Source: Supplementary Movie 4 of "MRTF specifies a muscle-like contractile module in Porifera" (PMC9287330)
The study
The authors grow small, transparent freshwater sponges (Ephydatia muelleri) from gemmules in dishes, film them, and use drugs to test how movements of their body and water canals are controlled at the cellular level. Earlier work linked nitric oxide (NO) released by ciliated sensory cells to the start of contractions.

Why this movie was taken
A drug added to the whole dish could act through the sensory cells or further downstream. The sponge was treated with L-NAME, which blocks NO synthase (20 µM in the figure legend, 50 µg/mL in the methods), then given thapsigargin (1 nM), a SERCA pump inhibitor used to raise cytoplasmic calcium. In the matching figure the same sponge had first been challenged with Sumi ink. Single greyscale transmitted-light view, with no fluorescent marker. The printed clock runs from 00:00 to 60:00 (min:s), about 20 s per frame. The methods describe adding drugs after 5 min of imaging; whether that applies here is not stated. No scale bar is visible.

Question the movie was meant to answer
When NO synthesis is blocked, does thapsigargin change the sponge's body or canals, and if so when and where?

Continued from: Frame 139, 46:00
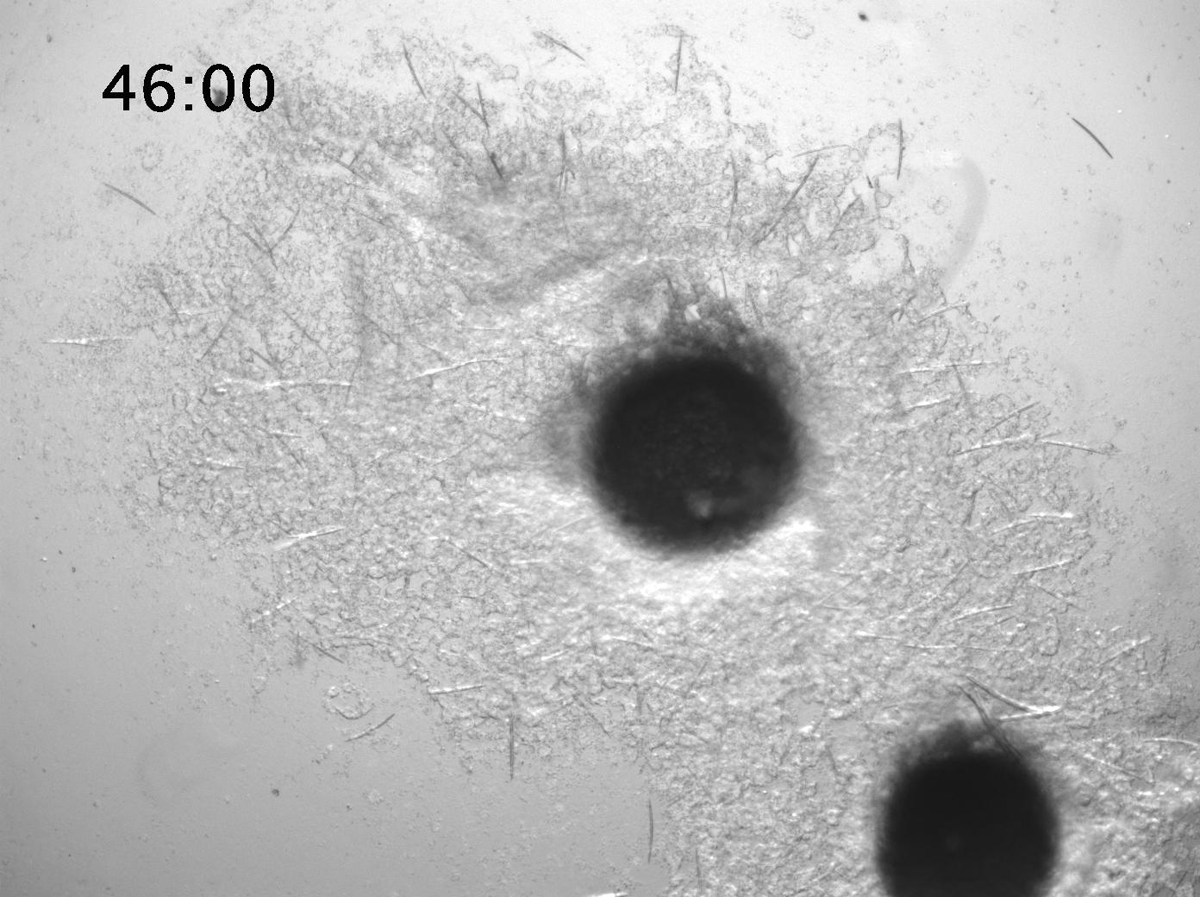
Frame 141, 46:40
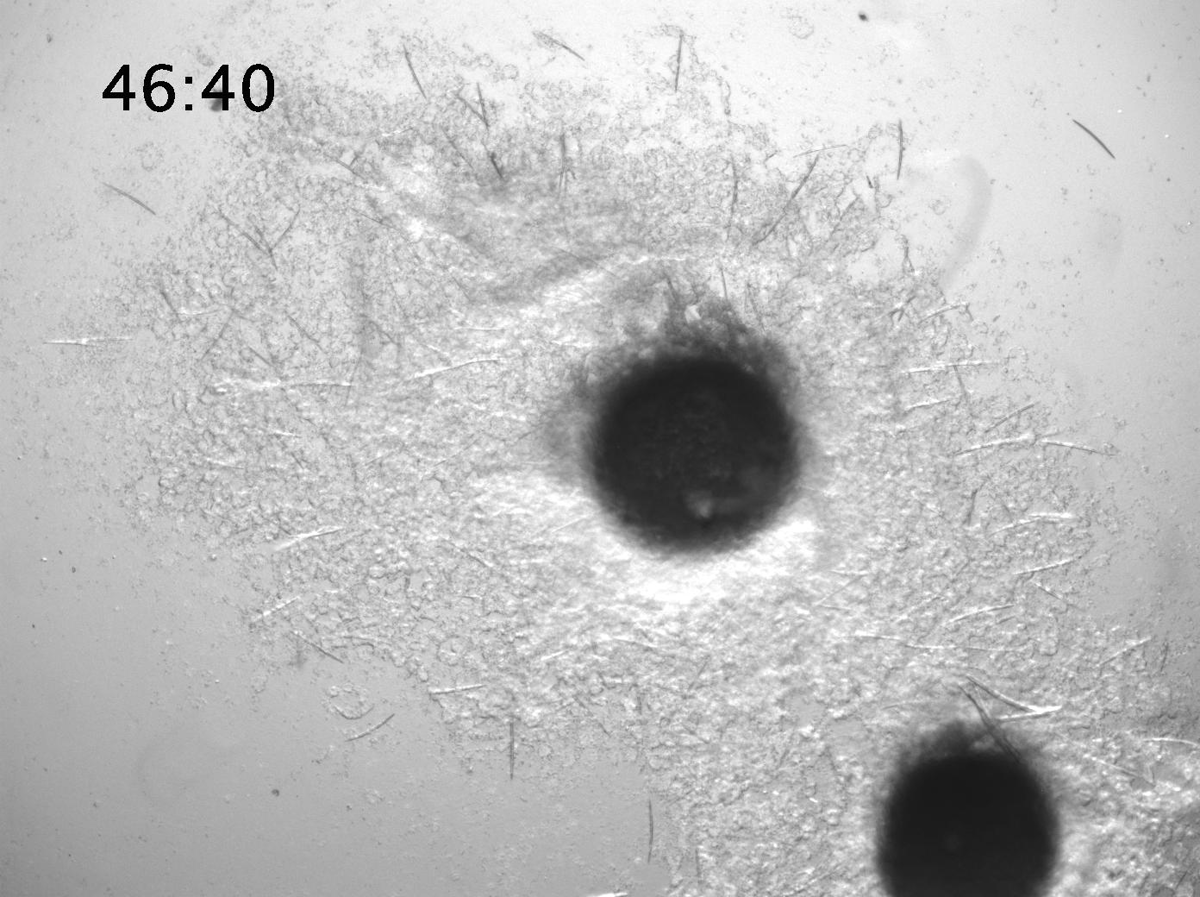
The sponge keeps extending its probable osculum and makes no other movement I can establish in these 40 seconds. The outer wall of the translucent finger advances a little farther from the margin at the same slow pace, while the loose spicule beyond it and the attached margin keep their places, so this is probably real inflation or tilting and not a shift of the whole view. Pressure in the canals behind it could be driving this.

The texture between chambers becomes a little more even and coarsely grained, most clearly on the outer flank and between the gemmules, and neither the flank canal nor the lost gaps can be seen again. The light from above would produce both effects, because it brightens tissue until pale lumens no longer stand out and picks out surface relief instead. Beside the dense tissue capping the first gemmule, a pale pocket edged by a darker arc becomes easier to see; it could be a lumen taking up water or simply a raised fold. These frames do not show whether the small spaces are open or closed.

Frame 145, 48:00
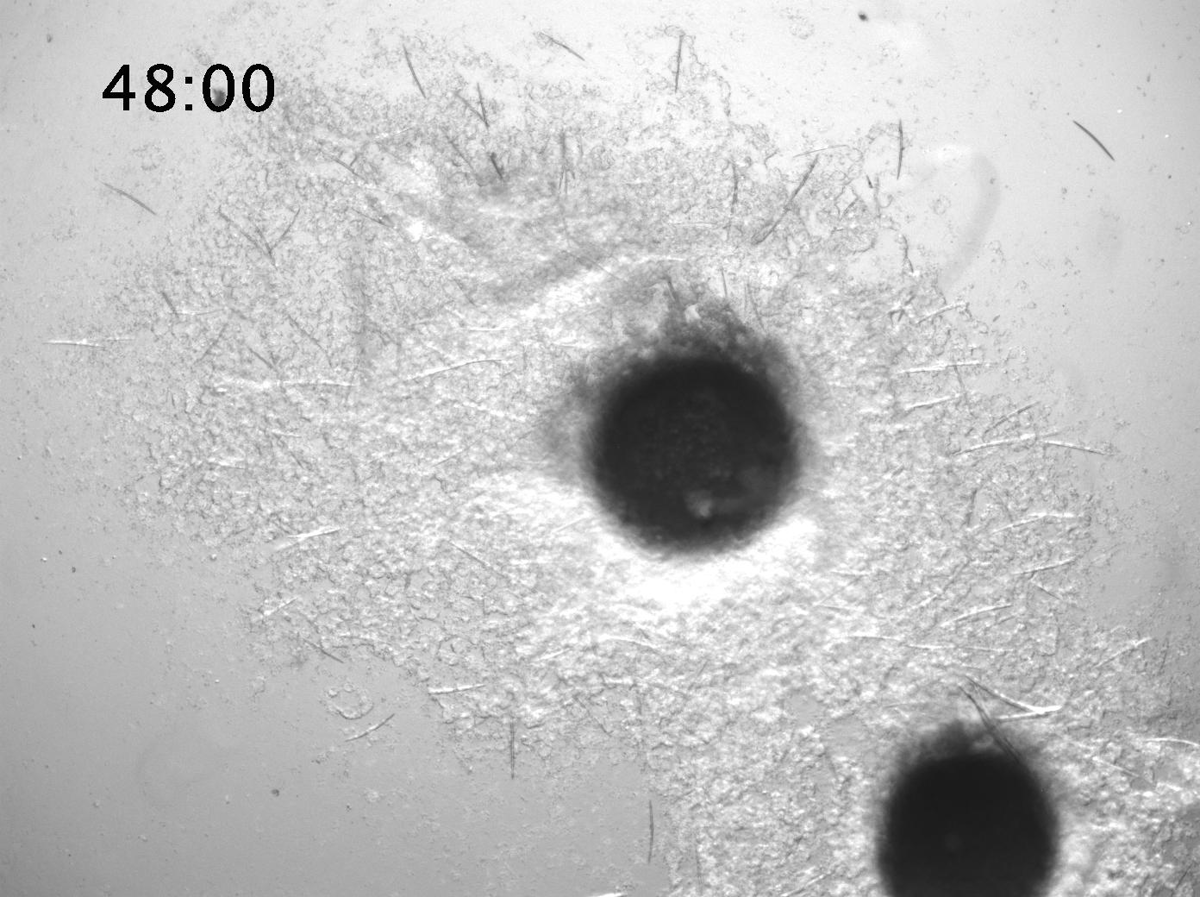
The sponge's probable osculum keeps filling or leaning outward. The translucent finger's outer wall bows clearly farther from the margin by 48:00, while the loose spicule beyond it and the gemmules stay put; the advance has been continuous since the light changed, so it is probably real inflation. Water entering from canals upstream could be pushing it out, whether from pinacocytes squeezing small spaces or from continued pumping, and no flow or opening is visible to choose between them.

Across the flank and between the gemmules, chambers keep their positions but form a coarser, more raised texture, and several fine spicules among them become fainter. This light shows the relief of the surface more than the depth of lumens, so the texture need not mean that tissue is thickening. The flank canal cannot be seen, but under these conditions an open canal would not stand out, and the attached margin holds. The frames therefore neither support nor exclude a slow contraction.

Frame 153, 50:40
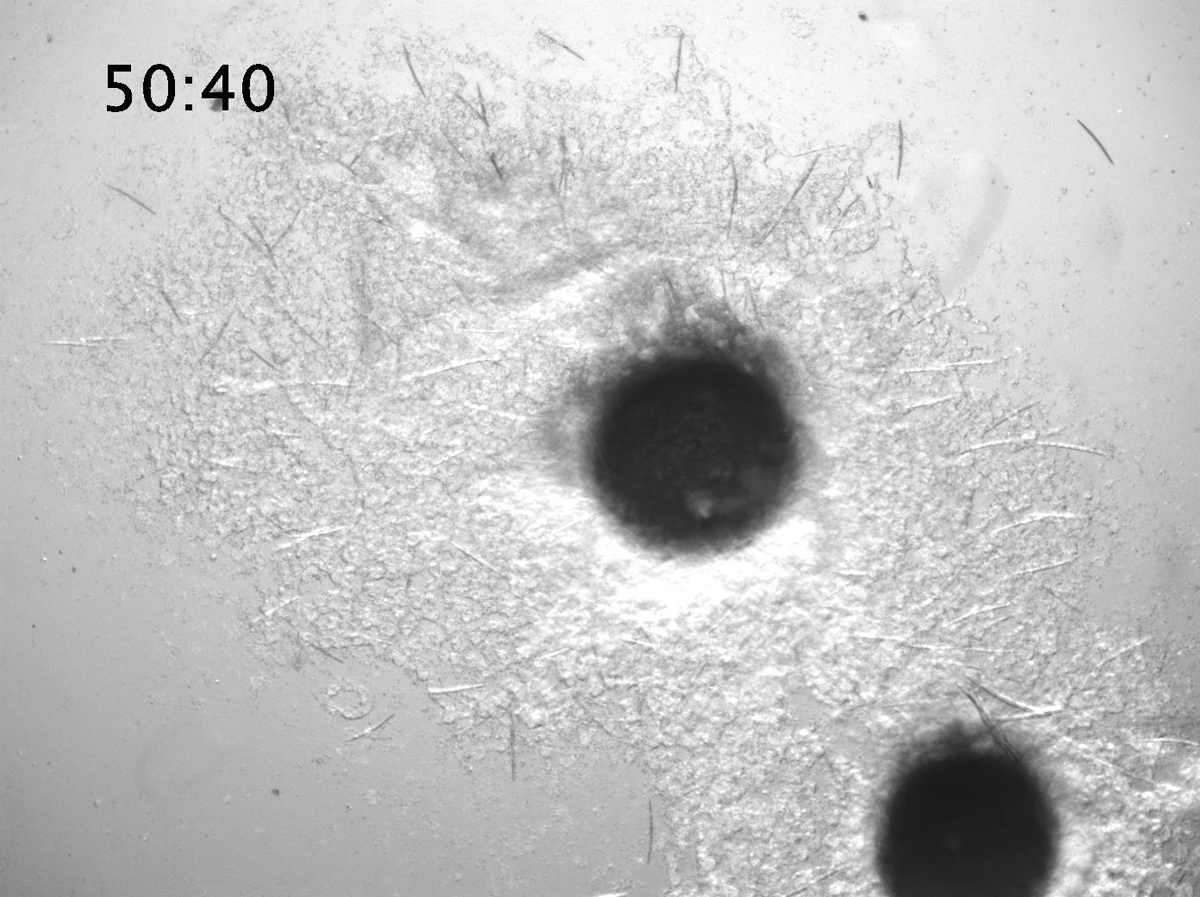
The sponge goes on extending its probable osculum, more slowly as this interval passes, and at least one canal may be showing as surface relief. The translucent finger's wall still moves outward to 50:40; since 44:00 it has advanced by roughly a seventh of the first gemmule's diameter while the loose spicule beyond has stayed put. Water is therefore probably still reaching the outlet and holding it inflated.

By 49:20 to 49:40 a fine curved edge appears on the flank, continuing inward past the long spicule and persisting to 50:40. It follows the course along which the flank canal was last visible, as would be expected if a filled lumen lifts the epithelium over it. A darker band and small shaded wedge farther inward, present since the light began to rise, could be a fold. Spicules and chambers nearby keep their places, and the lighting is now fairly steady, so this is probably real surface relief, though slight refocusing could contribute.

Pale gaps cannot be judged in this light. An open flank canal and inflated outlet would fit slow filling of the excurrent system, but they do not show what drives it, and neither calcium nor NO is visible.

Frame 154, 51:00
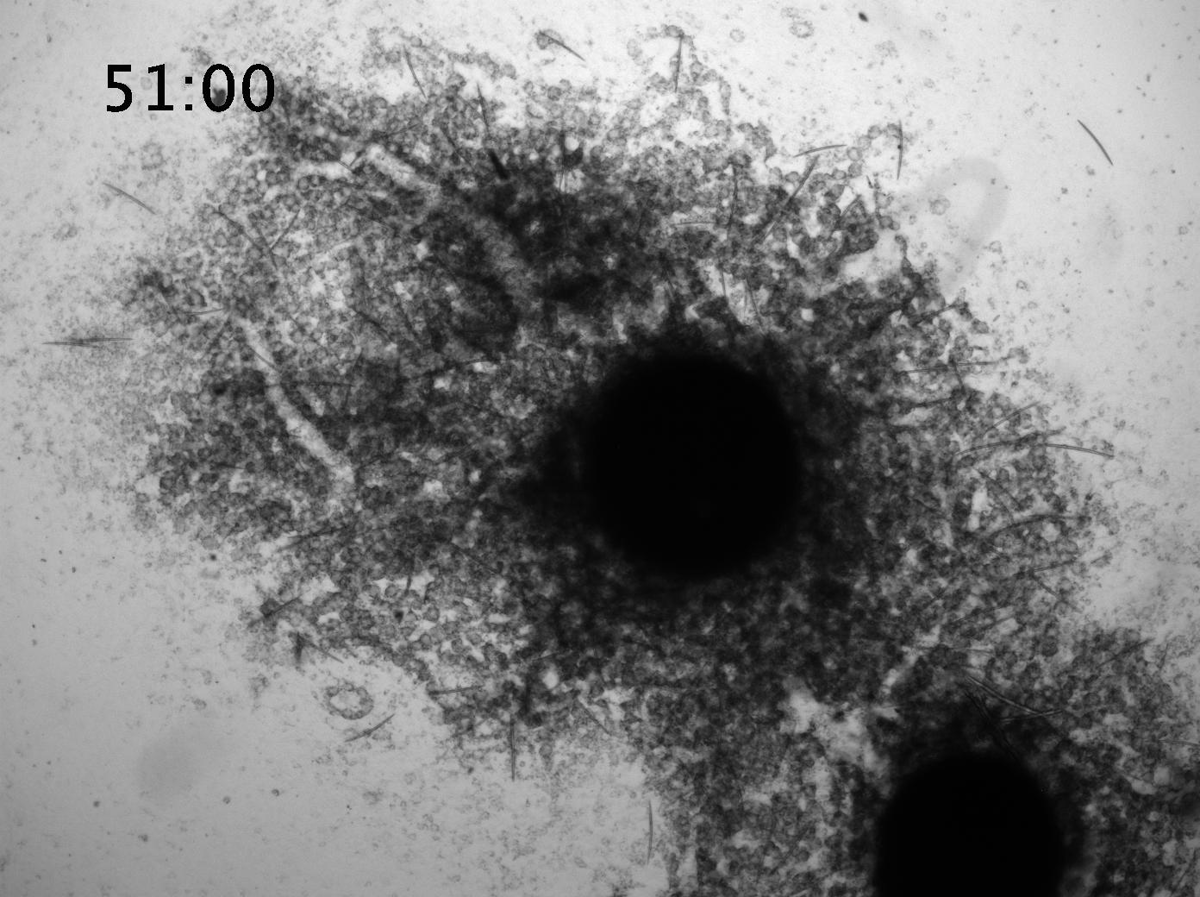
The sponge has open canals and many open spaces between its chambers, and its excurrent system is fuller than when lumens were last readable. The light from above or the side has apparently gone, and transmitted contrast returns within 20 seconds. Compared with 43:40, the long curved canal is wider, especially along its inner stretch, and the canal between the gemmules has widened by about a quarter, while the flank canal is about the same width. The pale area between chambers is much the same as then. The finger-like probable osculum now reaches its greatest extension. Water has therefore probably been filling canals and outlet together during the minutes when the light hid them.

Pinacocytes have taken minutes to reshape such canals in this movie, while the gemmules, spicules and margin stay in place here, so a sudden release within this frame is unlikely. Nothing suggests that the small spaces closed and reopened in between. Resumed pumping into relaxed canals, or gentle squeezing of incurrent spaces, could both account for the filling. If both drugs are present, the tissue is not locked in contraction.

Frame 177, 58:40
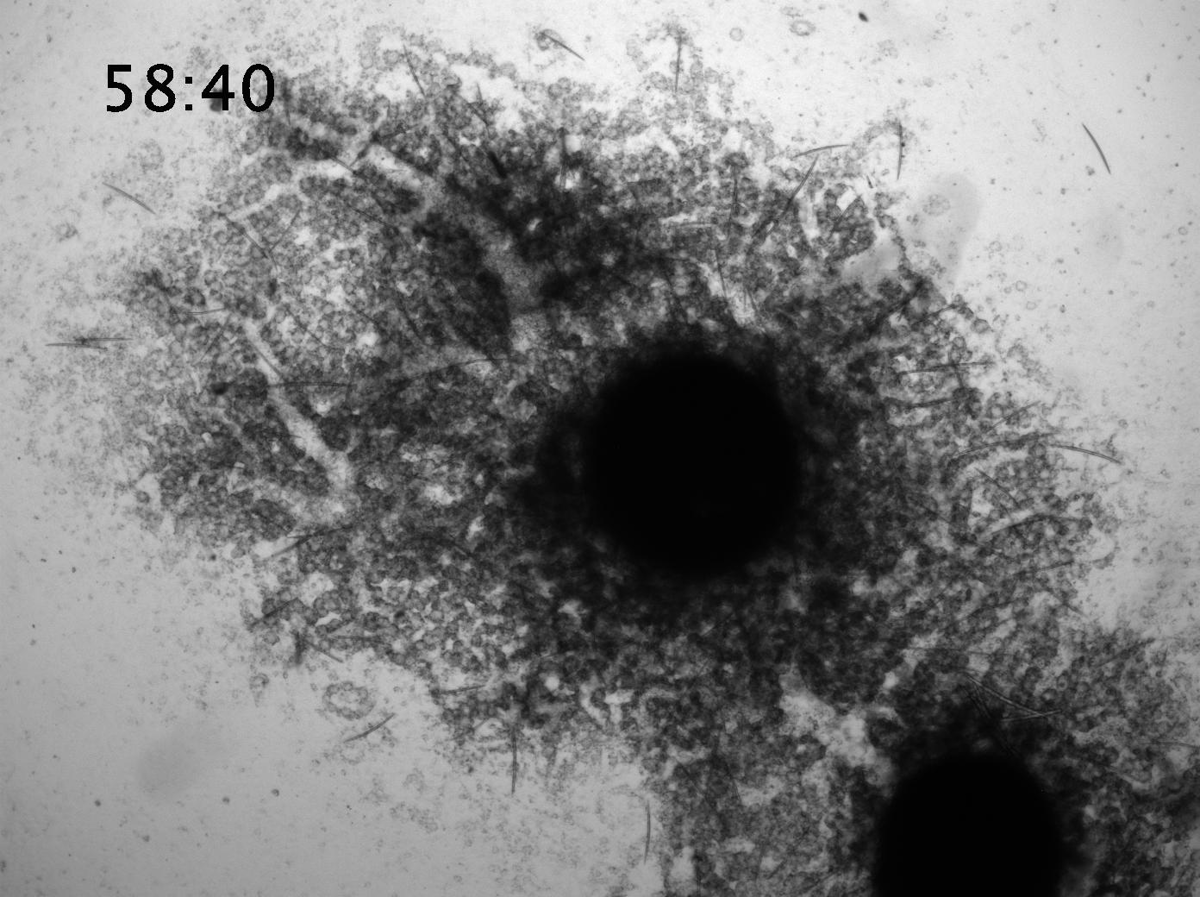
The sponge is filling its excurrent canals, possibly in a second inflation phase. The long curved canal widens along its middle and outer stretches and extends inward until it nearly reaches the first gemmule. Its outer branch becomes continuous by about 54:40, and a new side branch then grows clearer from its inner end. The flank canal broadens slightly at its inner end but not along its outer stretch, the canal between the gemmules widens a little more, and faint channels appear on the opposite side of the gemmule. Individual pale gaps among the chambers change shape, but their total area does not fall, unlike in the first inflation. Resumed pumping into relaxed canals would therefore explain the filling at least as well as squeezing of incurrent spaces.

The finger-like probable osculum begins drawing in almost at once, pauses between about 53:20 and 55:20, then shortens and tilts steadily, becoming a greyer lobe by 58:40. It may be contracting or losing pressure while the canals remain full; no opening or flow is visible.

If both drugs are present and L-NAME is effective, the sponge can refill its canals and move its outlet without new NO, but a spontaneous cycle remains possible.

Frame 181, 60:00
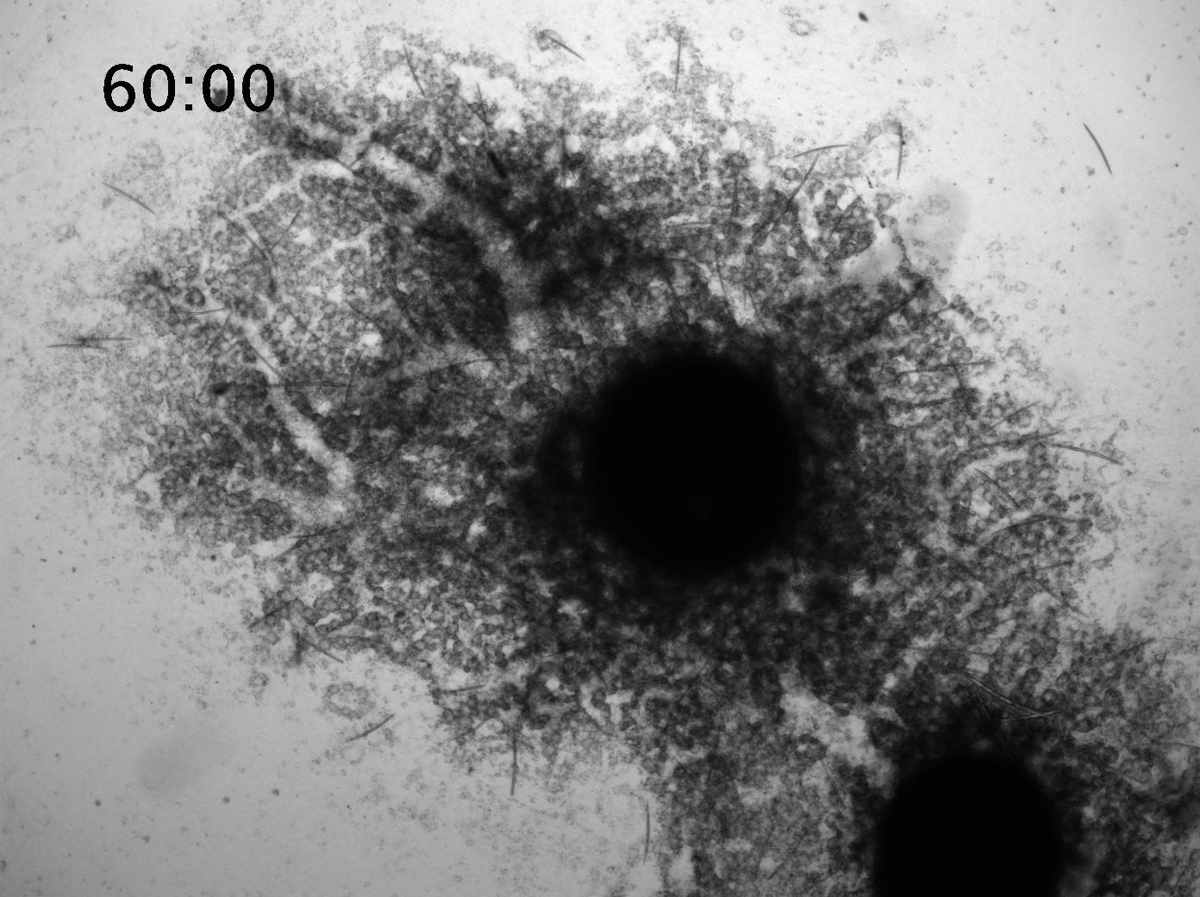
The sponge is still filling its excurrent canals as the movie ends, and the filling now reaches finer tributaries. Among the chambers between the two main canals, a small branched channel becomes more continuous from about 59:20, and narrow channels running from the long canal's outer branch toward the flank canal grow clearer. The two main canals stay wide without obvious further dilation. The pale gaps nearby show no net loss, so excurrent branches are relaxing and filling without a visible closing of the small spaces between chambers.

The probable osculum keeps shortening, and its grey lobe loses about a fifth of its area by 60:00. Contractile cells there may be narrowing the outlet, which would help hold water in the canals, but tilting or pressure loss remains possible.

The movie stops before showing whether a second squeeze follows. It shows slow, uneven contraction, recovery and refilling. If both drugs were present and L-NAME worked, these movements do not need new NO. The companion hour-long movie of this sponge under L-NAME with ink shows no comparable compaction, which makes a spontaneous contraction less likely, but it does not control for the dish shift or for adding solution.

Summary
Young *Ephydatia* pump water through choanocyte chambers. They have no nerves or muscle; contractile pinacocytes are thought to reshape the canals. Here the tissue between canals held steady until about 04:00, apart from a dish shift near 02:00 and a faint lobe, a probable osculum, emerging at the margin soon after. Small openings then shrank while the flank canal widened (to 06:40), which fits an inflation phase. The tissue compacted, mostly between 05:20 and 10:00, the lobe withdrew and the long curved canal nearly closed by 13:20, though the attached margin barely retreated. From about 15:00 chambers separated again, but recovery was patchy: the flank canal refilled first while the long canal was still closed at 36:20. The probable osculum extended from 21:20 to 27:40, withdrew abruptly, then extended again from about 37:00 to 51:00 as canals returned. Altered lighting (44:00 to 50:40) masked lumens; the tightening it suggested is not supported, and canals were wider afterwards. By 60:00 the long canal was wide again along its original course, finer branches were filling and the probable osculum was shortening. Calcium-driven actomyosin probably powers the squeezing, but neither was visible.

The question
Partly. The body and canals did change: inflation-like redistribution from about 04:00 to 06:40, compaction largely complete by 10:00, uneven relaxation from 15:00 to 28:40, and canal refilling from about 37:00 to 60:00. Compare 00:00, 13:20 and 60:00; 44:00 to 50:40 should not be used to judge canal width. If L-NAME was working throughout, these movements did not need new NO, which would place thapsigargin's action downstream of NO synthesis. Two companion movies support this. The same sponge, under L-NAME and challenged with ink, shows no such compaction in an hour, and a different sponge given thapsigargin alone compacts from about the same clock time (near 04:00) and recovers by about 30:00. The movie still cannot prove that thapsigargin was the cause: its addition is not visible, the first changes may precede a 5-minute addition, and nothing here controls for the dish shift or for adding solution.

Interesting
First, the long curved canal nearly disappeared yet returned along the same course (00:00, 13:20, 60:00). Canals probably collapse and reopen within a lasting epithelial layout, without being rebuilt. I am fairly confident; membrane-labelled pinacocytes followed through a cycle would test it.

Second, regions were out of step: the canal between the gemmules stayed open while the long canal closed, then fell to about half its starting width near 28:40 to 33:00, when the flank canal had already refilled. This could reflect local water displacement or uneven calcium responses. The asynchrony is clear, its cause is not; calcium imaging with tracer beads would separate them.

Third, the probable osculum extended and withdrew three times: out by 04:00 and gone by 10:00, out by 27:40 and half withdrawn two minutes later, out by 51:00 and then shortening while the main canals stayed wide. It sits where pale canals met at the margin at 00:00, and the companion ink movie shows a lobe at the same place, which supports its identity. Its first withdrawal accompanied the contraction; the others did not coincide with a visible squeeze of the body, so the outlet may be controlled partly independently, or its wall may simply tilt or lose pressure. I am confident of the movements and unsure of their role; side-view imaging with beads, or removing the osculum, would test this.

